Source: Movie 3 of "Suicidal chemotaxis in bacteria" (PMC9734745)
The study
The authors place surface-attached Pseudomonas aeruginosa in microfluidic channels with stable antibiotic gradients and track thousands of cells as they move by twitching (pili that extend and retract) and form biofilms.

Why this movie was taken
To test the role of PilG, a response regulator of twitching motility. Left panel ("pilG comp"): the deletion mutant with pilG restored at its own locus. Right panel ("pilG mutant"): in-frame pilG deletion. Tryptone broth flows through the top half of each channel; tryptone broth plus ciprofloxacin (maximum 10 times the minimum inhibitory concentration) flows through the bottom half, so the drug gradient runs vertically. Flow is at right angles to the gradient. Cells appear white on black; the methods describe brightfield imaging with a 20X objective at 1 frame per min, so the white is probably processed brightfield, not a reporter. The bright rounded object at the right of each panel is not labelled. Printed clock: 0 to 1048 min. Scale bar 100 µm.

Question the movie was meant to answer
How do cells of each strain move and become distributed across the ciprofloxacin gradient over time, and do the two strains differ?

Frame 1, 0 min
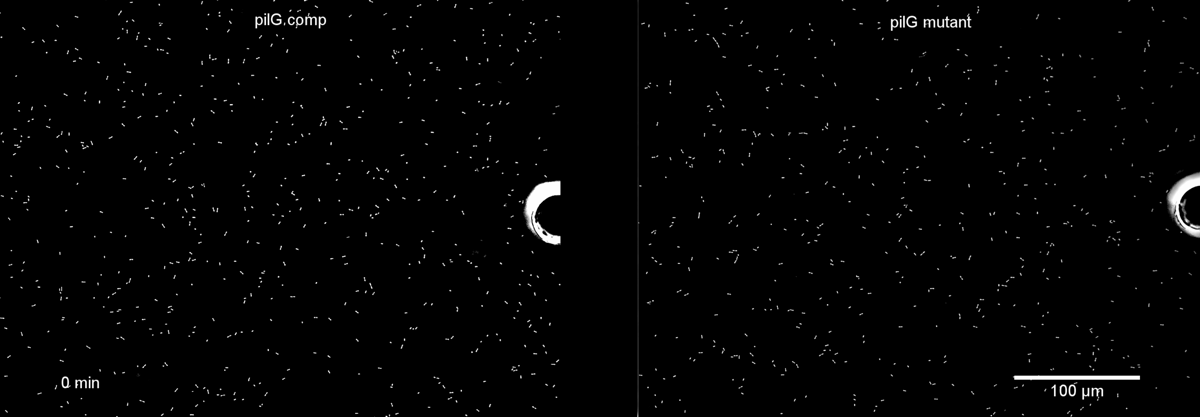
Single *Pseudomonas aeruginosa* cells have settled on the channel floor and not yet built a biofilm: in both strains, short rods lie scattered alone or in small groups, some end to end as if recently divided. Neither population is visibly concentrated toward the drug-free or drug-rich side, so later asymmetry can be judged against a fairly even start.

Attached cells normally twitch by extending type IV pili from a pole, gripping the surface and retracting them, with ATP-driven motors powering both strokes. From other work, PilG belongs to the Pil-Chp chemosensory pathway: the kinase ChpA phosphorylates it, and it promotes pilus extension, raises cAMP and helps set which pole leads. Cells lacking it should therefore pull themselves along poorly, while restoring the gene should rescue movement.

Ciprofloxacin, mixing sideways by diffusion between the two streams, traps gyrase and topoisomerase IV on DNA, causing breaks. Exposed cells often induce the SOS response, stop dividing and elongate into filaments; few are long now. The experiment can thus separate redistribution by motility from local differences in growth, killing and detachment, because flow runs across the gradient. One frame cannot show whether any cell is moving.

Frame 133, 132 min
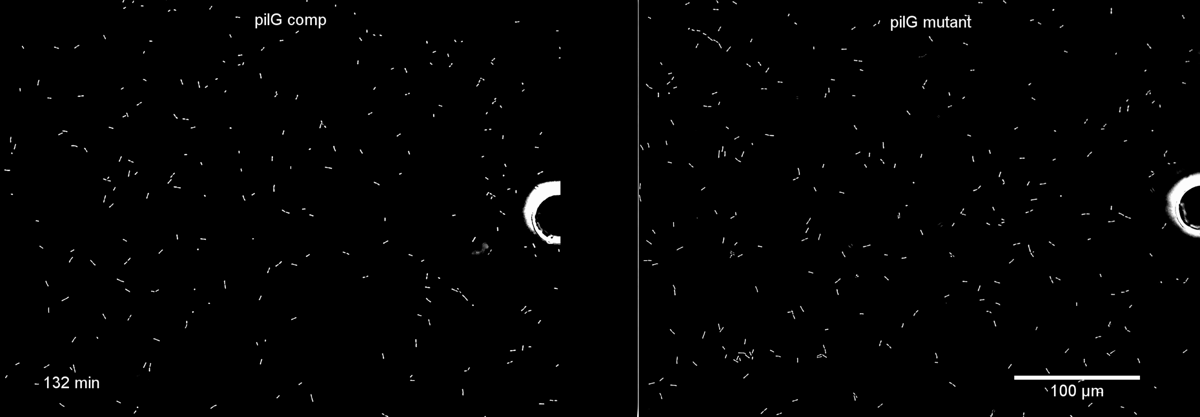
Attached cells are settling into growth under flow, and the strains already differ in how far they crawl, though neither migrates along the gradient. The complemented strain lost almost half its cells, mostly within the first 10 to 20 min and on both the drug-free and drug-rich sides. This early, gradient-wide loss suggests weakly attached cells leaving, perhaps as flow began, rather than ciprofloxacin killing. The mutant lost about a fifth, but one pair of channels cannot show that PilG affects adhesion.

Remaining rods in both strains have lengthened, most noticeably after about 88 min. Fresh broth supports growth, and toward the drug SOS-blocked division may add to it, although long filaments have not appeared.

Mutant cells near the drug-free edge form a chain that persists from 88 to 132 min, and a loose group persists near the drug-rich edge, as expected if daughters cannot pull apart. Followed individually, roughly half of complemented cells shift more than 4 µm in 20 min, against about a quarter of mutants, so restoring PilG restores twitching, while its loss weakens movement without abolishing it. Complemented movers head toward and away from the drug about equally; their net drift is along the channel, so flow may contribute.

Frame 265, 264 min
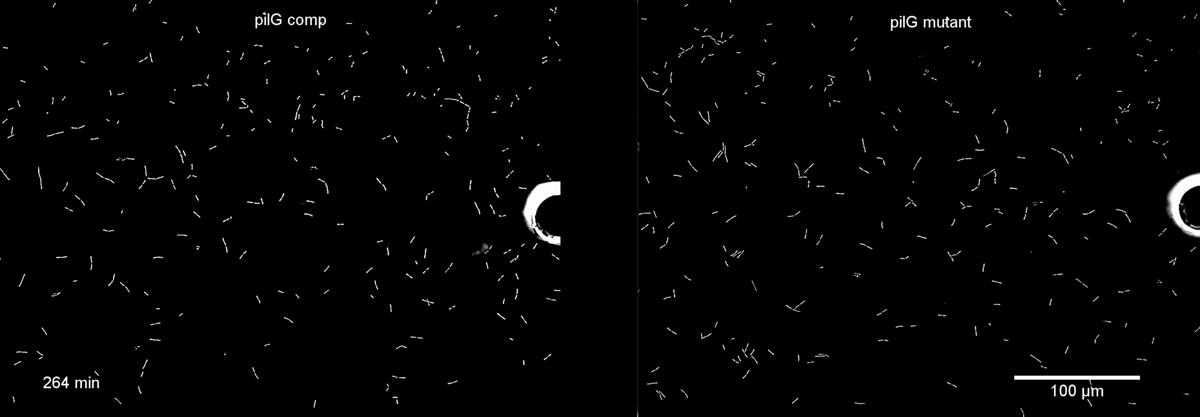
Ciprofloxacin is now separating dividing cells from cells that grow without dividing. In both strains, cells on the drug-free side stay mostly short, and the complemented population becomes denser there. From about 176 min, many cells in the middle and on the drug-rich side become clearly longer: a fifth to a quarter exceed 7 µm then, and about a third or more by 264 min. This fits broken DNA activating the SOS response, whose inhibitor SulA blocks the division protein FtsZ while growth continues. Since both strains elongate, this response evidently does not require PilG.

Movement differs more. On the drug half, more than half of tracked complemented cells shift over 4 µm in 20 min but only about one mutant in six, and the mutant's loose group near the drug-rich edge stays put. Complemented cells still go toward and away from the drug about equally. The mutant's drug-free chain has become a cluster of short cells, as expected when daughters remain where they are born.

A long, bent, segmented chain comes into view among complemented cells on the drug-free side, already swinging near the rounded object at 236 min. Around 250 to 256 min it slips some 40 µm along the channel, far faster than neighbours crawl, so flow probably dragged it there. Directed migration is not yet shown.

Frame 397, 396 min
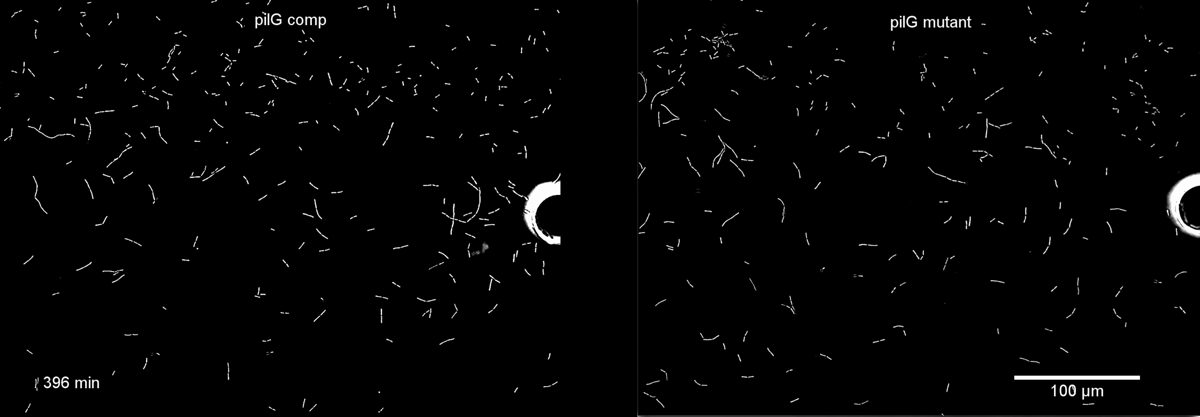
Drug-free growth now separates the strains by where daughters end up. Complemented cells multiply into a broad, loose band of short rods that keep regrouping, as expected if pilus retraction pulls siblings apart. Mutant cells also divide there, but their progeny stay in tight clusters where the earlier chain and a few other founders sat. Tracked mutants on that side still move, about 3 µm in 20 min against 5 to 6 µm for complemented cells, so the *pilG* deletion weakens dispersal more than it abolishes movement or growth.

Deeper in the gradient, both strains elongate further, some cells reaching tens of micrometres, consistent with sustained SOS arrest. Several filaments, including complemented ones, lengthen almost in place. Both strains thin out near the drug-rich edge, and the mutant's loose group there largely disappears; detachment or lysis is likely, since few mutants in that region crawl at all.

The complemented chain shifted about 45 µm toward the drug between 264 and 286 min, at about 2 µm/min, then fragmented. Its trailing arm swung freely, as if flow moved it, while the chain as a whole travelled across the flow, so pili on its attached cells probably did the pulling. One chain does not establish directed migration, and other movers show no preference for the drug.

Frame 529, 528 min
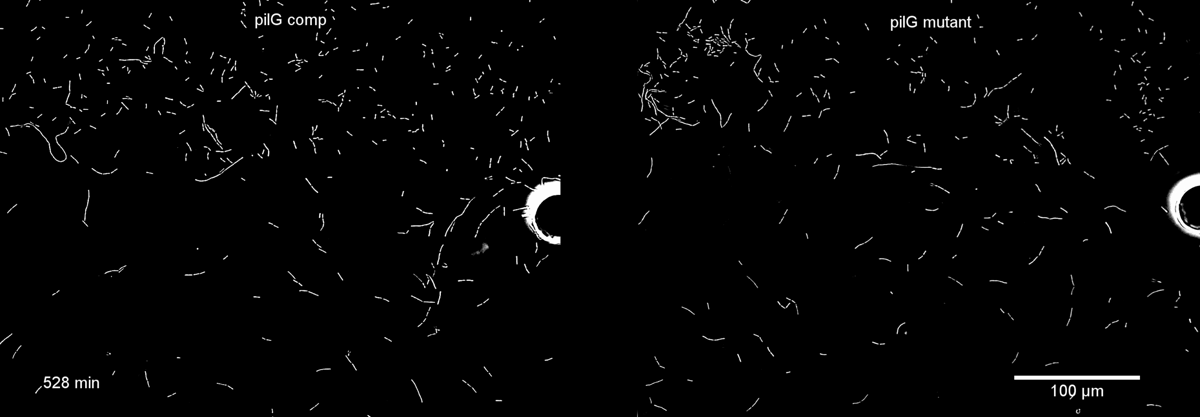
Complemented cells now pair division with dispersal: the loose band of short rods gets denser and its edge moves some 30 µm toward the drug, while siblings keep regrouping. Mutant cells multiply too, but mainly by filling in and enlarging the existing drug-free clusters, including crowded, looping chains. With twitching weakened, growth itself probably pushes many of these cells outward. Tracked complemented movers go toward and away from the drug equally often during this time, so division plus random spreading is enough to explain their advance.

At that edge, one complemented filament roughly doubles to about 40 µm while barely shifting, showing that biomass synthesis continues after division stops. Beyond the edge, elongated cells thin out in both strains. A branched group of mutant filaments dwindles stepwise and is gone by 528 min, which suggests lysis or detachment rather than crawling away.

Near the rounded object, complemented cells line up in long, changing strands reaching toward the drug side, possibly twitching end to end. Filaments there may therefore still be motile, though flow could help align them.

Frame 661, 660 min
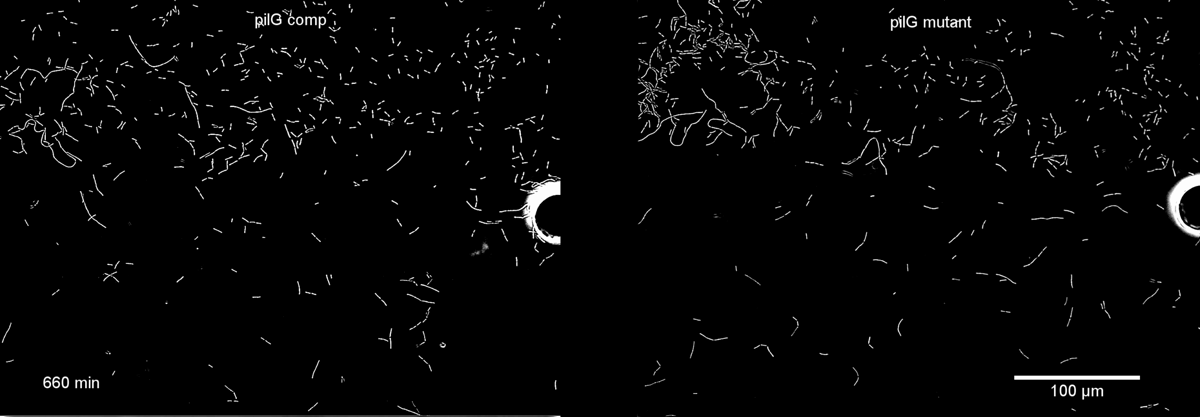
The complemented cells are filling their drug-free band rather than pushing it further toward the drug. Short rods become denser and keep regrouping, yet the band's edge stays roughly where it was, so the earlier advance was not sustained. Division probably balances arrest and loss there, a growth limit set by ciprofloxacin. Around this edge, however, tracked complemented cells that move now head toward the drug about three times as often as away, while mutants at the same depth show no preference. This is a first hint of biased twitching, still too slight to move the edge. One filament here roughly doubles to about 20 µm between 594 and 660 min and shifts a similar distance along the channel, so a division-blocked cell may still twitch, though flow could have carried it.

Mutant cells keep building on inherited positions: their largest cluster becomes a dense, looping ring, with long, bent filaments along its drug-facing side. Siblings probably keep dividing on the drug-free side while those facing ciprofloxacin elongate under SOS.

Deeper in the drug, both strains thin out. The complemented strands near the rounded object break up by about 616 min, while short cells gather around it; whether strand members dispersed, detached or died is unclear.

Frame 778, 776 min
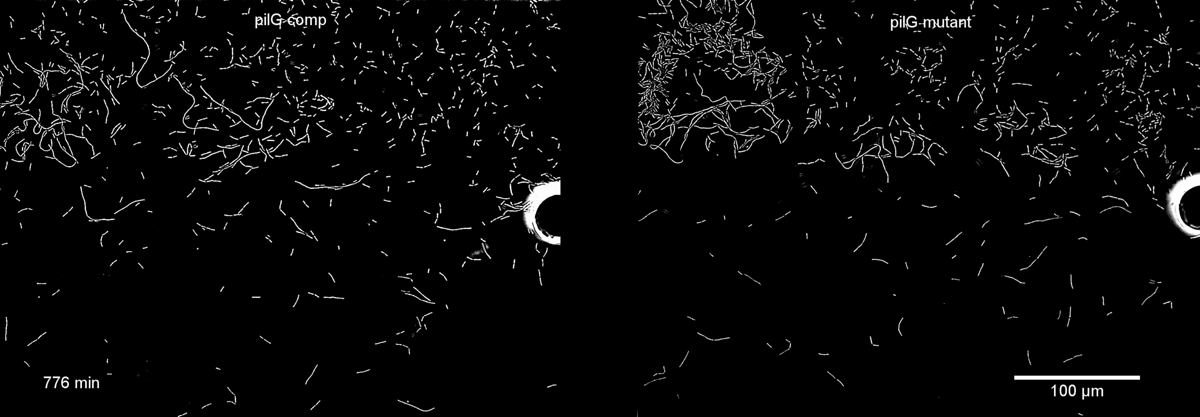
Complemented cells now turn up beyond their growth edge in greater numbers, especially after about 718 min, while drug-side mutants mostly keep their positions. Most of these newcomers are rods or modest filaments, scattered and changing place. Just beyond the edge, tracked complemented movers head toward the drug two to three times as often as away, drifting about 2 µm toward it in 20 min, while the few moving mutants show no clear preference. This favors biased twitching over flow, which runs across the gradient, and reverses the earlier thinning there.

At the edge, long complemented filaments show how cells cope with partial division arrest. One lengthens to about 60 µm and bends; another bends sharply, reaches about 50 µm by 717 min and then stops. A separate filament of roughly 25 µm travels toward the drug until it nearly meets that one's tip by 776 min, so a division-blocked cell can still move. The envelope probably keeps extending between adhesions until the cell buckles.

The mutant's drug-free clusters thicken, and filaments form a dense mesh along their drug-facing margin without advancing much. Deeper mutants barely lengthen, suggesting that higher ciprofloxacin stalls growth as well as division; some may be dead. Several deep complemented cells also stay fixed, so restoring PilG does not keep every exposed cell moving.

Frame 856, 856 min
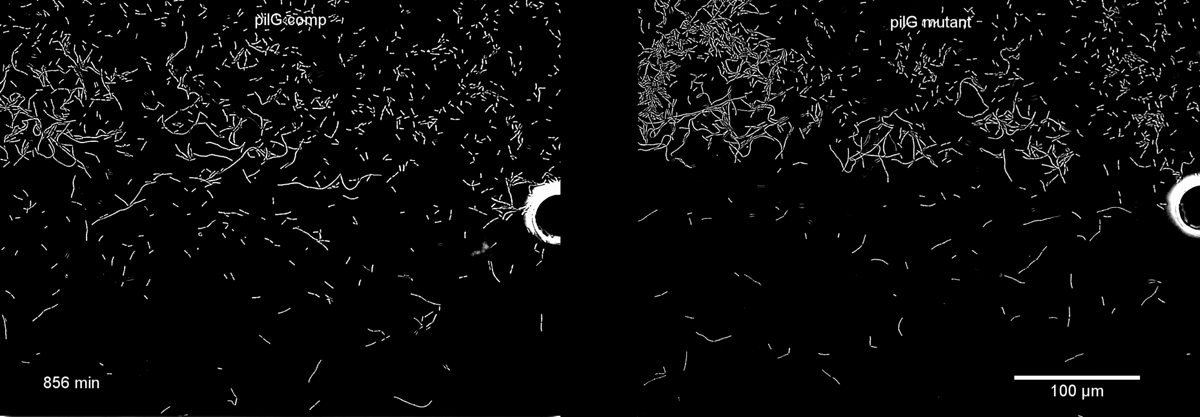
Complemented cells keep leaking into the drug while the mutant only fills in its existing clusters. Short complemented rods become more numerous up to about 100 µm beyond the dense edge. Their movers there go toward the drug more than twice as often as away, a drift of about 1 µm in 20 min; too few mutants move at this depth for a fair comparison. Because the rods remain short, most have probably arrived too recently to filament, which favors continual twitching from the band over local growth, with some added by flow.

The bent pair of filaments near the edge loses a member: between 816 and 842 min one arm fades and disappears while the other holds. Detachment or lysis could explain the loss. By 856 min an edge filament reaches the remaining arm, and other filaments there swing and re-loop within minutes, faster than growth alone would allow.

The mutant's ring fills inward and its filament mesh thickens without advancing. Deeper mutants stay put and scarcely lengthen, so survival there remains unknown.

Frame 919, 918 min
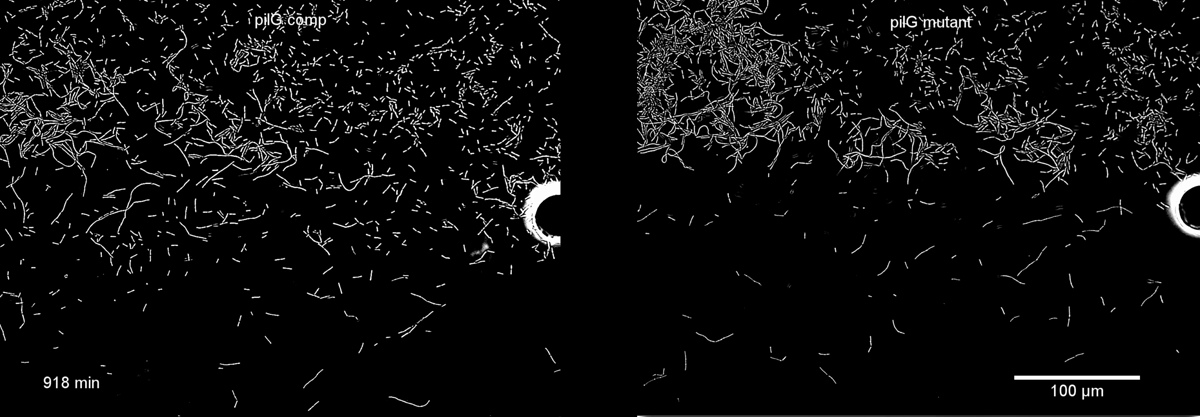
The complemented cells are now filling the drug-exposed zone that the mutant still leaves nearly empty. Short rods build up beyond the growth edge throughout, most clearly after about 896 min, and the gap between dense band and scattered cells blurs. They still thin out about 100 µm past the edge, but that limit has crept some 20 µm deeper since 856 min, so cells are both infilling and advancing. Continued twitching out of a growing band is the likeliest source: tracked movers in the zone go toward the drug more than twice as often as away, while the few mutant movers show no preference. Some rods may be delivered by flow or divide near the edge.

Filaments also remain mobile: between 876 and 886 min the long bridge reaching from the edge into the drug comes apart, and by 918 min its remaining members have swung and crossed while short rods gather beside them. Pilus pulling could do this, helped by growth and flow.

Mutant clusters thicken, with only a few rods just beyond their margin. Deeper mutants hold position with little elongation, as do several of the deepest complemented filaments, consistent with stalled growth or death.

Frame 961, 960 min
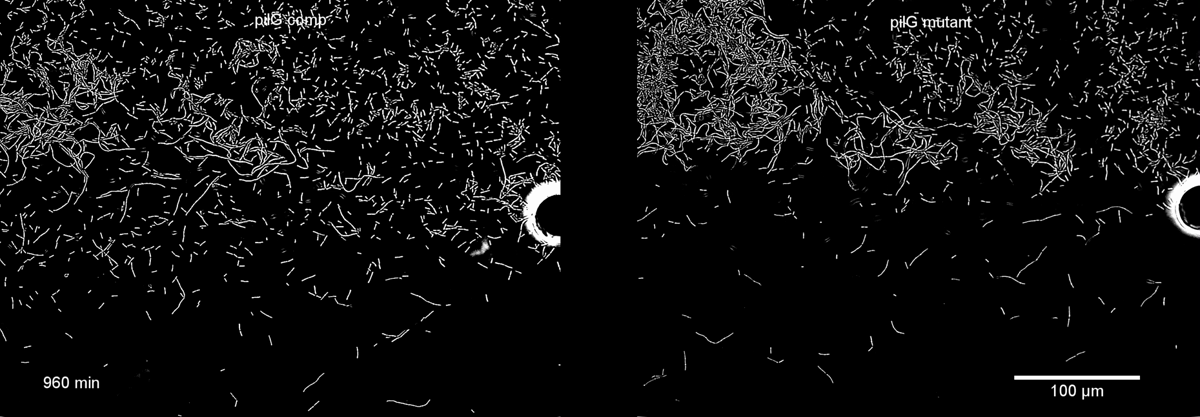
The complemented cells keep supplying short rods to the drug-exposed zone, and the mutant is only beginning to enter it. Beyond the growth edge, complemented rods become denser; the crowded part extends about 20 µm further toward the drug while the sparse leading fringe stays at about the same depth. New arrivals at that fringe are perhaps balanced by cells that stall, detach, die or turn back at higher ciprofloxacin. Tracked movers in the zone go toward the drug about two and a half times as often as away, a mean drift of about 1.6 µm in 20 min, whereas mutant movers split evenly. Because purely random dispersal would not give each cell a net drift, this favors biased twitching, though blocked paths back into the crowded band could contribute.

The filaments that had swung and crossed beyond the edge are largely gone from there by about 932 min, with mostly short rods taking their place. Around the rounded object, rods and filaments gather into a tangle. One filament stays anchored there while others shift, probably through adhesion and sheltered flow as well as pilus pulling.

Mutant clusters thicken and nearly join along their drug-facing margin, as expected from growth with weak dispersal. Deeper mutants and most of the deepest complemented filaments hold position without clear lengthening, so stalled growth or death there remains likely.

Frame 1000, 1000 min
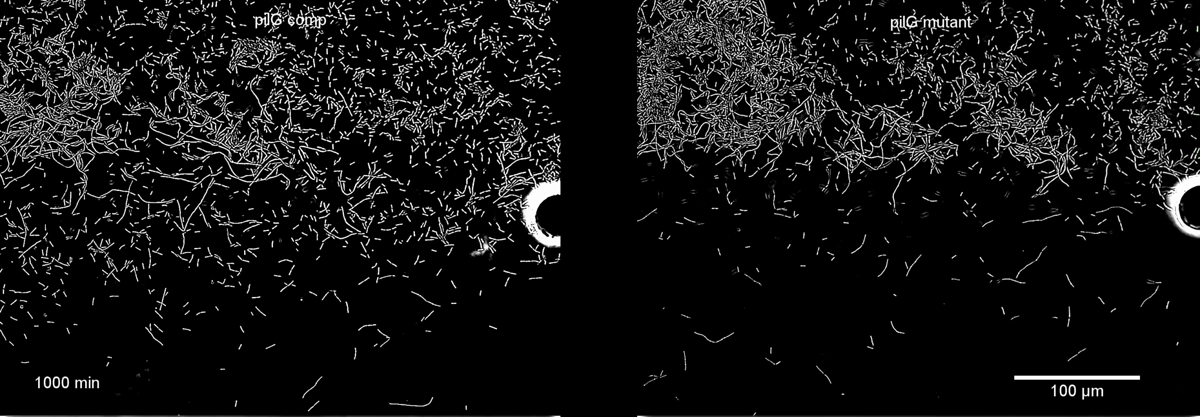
The complemented cells are now gathering into small groups inside the drug-exposed zone as well as scattering through it. A sharply curved filament holds its place there throughout while rods cluster at one end, and from about 980 min other rods collect into star-like groups closer to the drug. Short cells keep changing position around these groups, so twitching cells probably stall where they meet anchored neighbours or their secreted matrix. Local division could add members nearer the edge, but 40 min is short for drug-stressed cells to build such groups alone. Movers in the zone head toward the drug almost three times as often as away, drifting about 2 µm toward it in 20 min, and the limit of arrivals advances roughly 15 µm, so the zone grows deeper as well as denser.

The mutant's clusters close their remaining gaps along the drug-facing margin. Short rods also increase within about 60 µm of it, but mutant movers show no net preference for the drug. Some appear in open space between two views and faint objects come and go, so flow probably delivers part of them without twitching. Deep mutant filaments and the deepest complemented ones neither move nor clearly lengthen.

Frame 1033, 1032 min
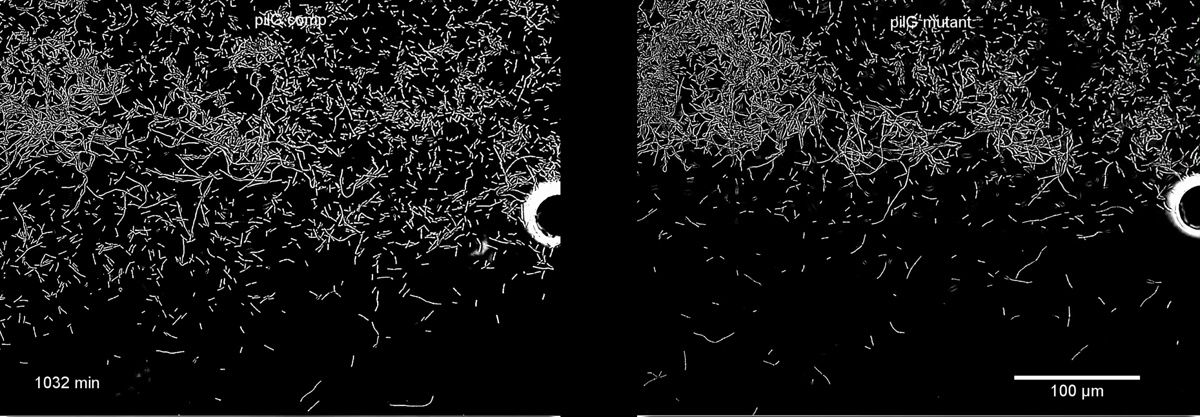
The complemented cells keep loading the drug-exposed zone, and its groups now look like lasting gathering points rather than chance encounters. The sharply curved filament and the star-like groups closer to the drug are still there at 1032 min, while the short rods around them keep taking new positions. Anchored cells, perhaps with matrix, probably slow the passing twitchers, so members come and go while the group persists. Movers still head toward the drug about three times as often as away, but numbers fall steeply at about the same depth as at 1000 min, so the advance of the limit has nearly paused.

The mutant keeps gaining short rods just beyond its margin. Within about 60 µm of it they now reach roughly half the complemented number, but deeper in the drug they remain far fewer. Faint objects come and go there and tracked mutants make little headway toward the drug, so loosely attached cells carried by flow probably contribute, along with growth at the margin. Its clusters thicken by growth and their filament mesh hardly moves forward. The deepest filaments in both strains mostly hold position and length, leaving their viability unknown.

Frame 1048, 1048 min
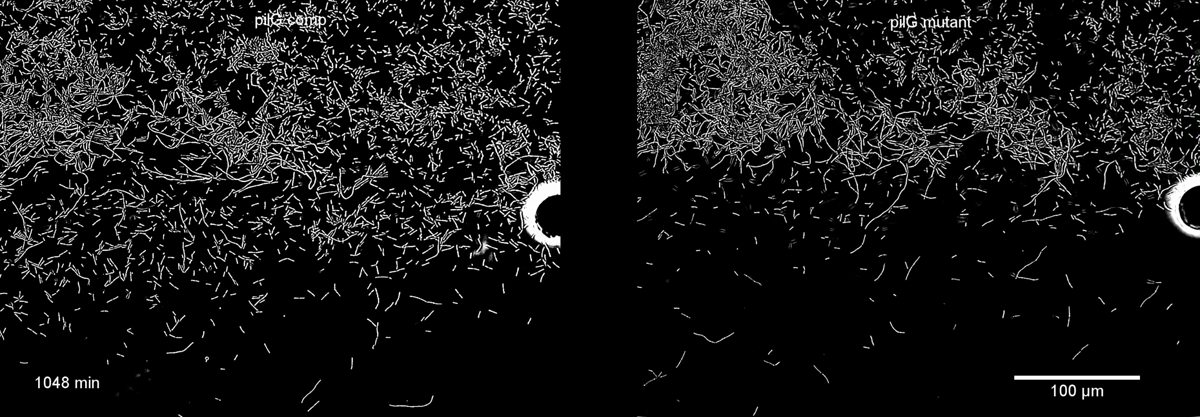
The complemented cells end the movie still exchanging places in the drug-exposed zone, and their gathering points differ in permanence. The sharply curved filament keeps its fan of aligned rods, but the star-like group closer to the drug loosens by 1048 min into mostly short rods. Several long cells that reached from the growth edge into the drug have also gone, leaving short rods there. Twitching away, detachment or lysis could each remove them; a burst of division is unlikely in 16 min under ciprofloxacin.

Mutant clusters and their filament mesh barely advance. Short mutant rods are fairly common just beyond them, about half the complemented number, but sparse deeper in, and the deep filaments of both strains stay fixed.

Overall, both strains grow and filament, but only the complemented one heavily populates the drug-exposed zone. Its movers there still go toward ciprofloxacin more than twice as often as away, while mutant movers are few and show no clear preference, so PilG-dependent, biased twitching probably drives that spread. One channel per strain, crowding behind the zone and some delivery by flow still limit this conclusion.

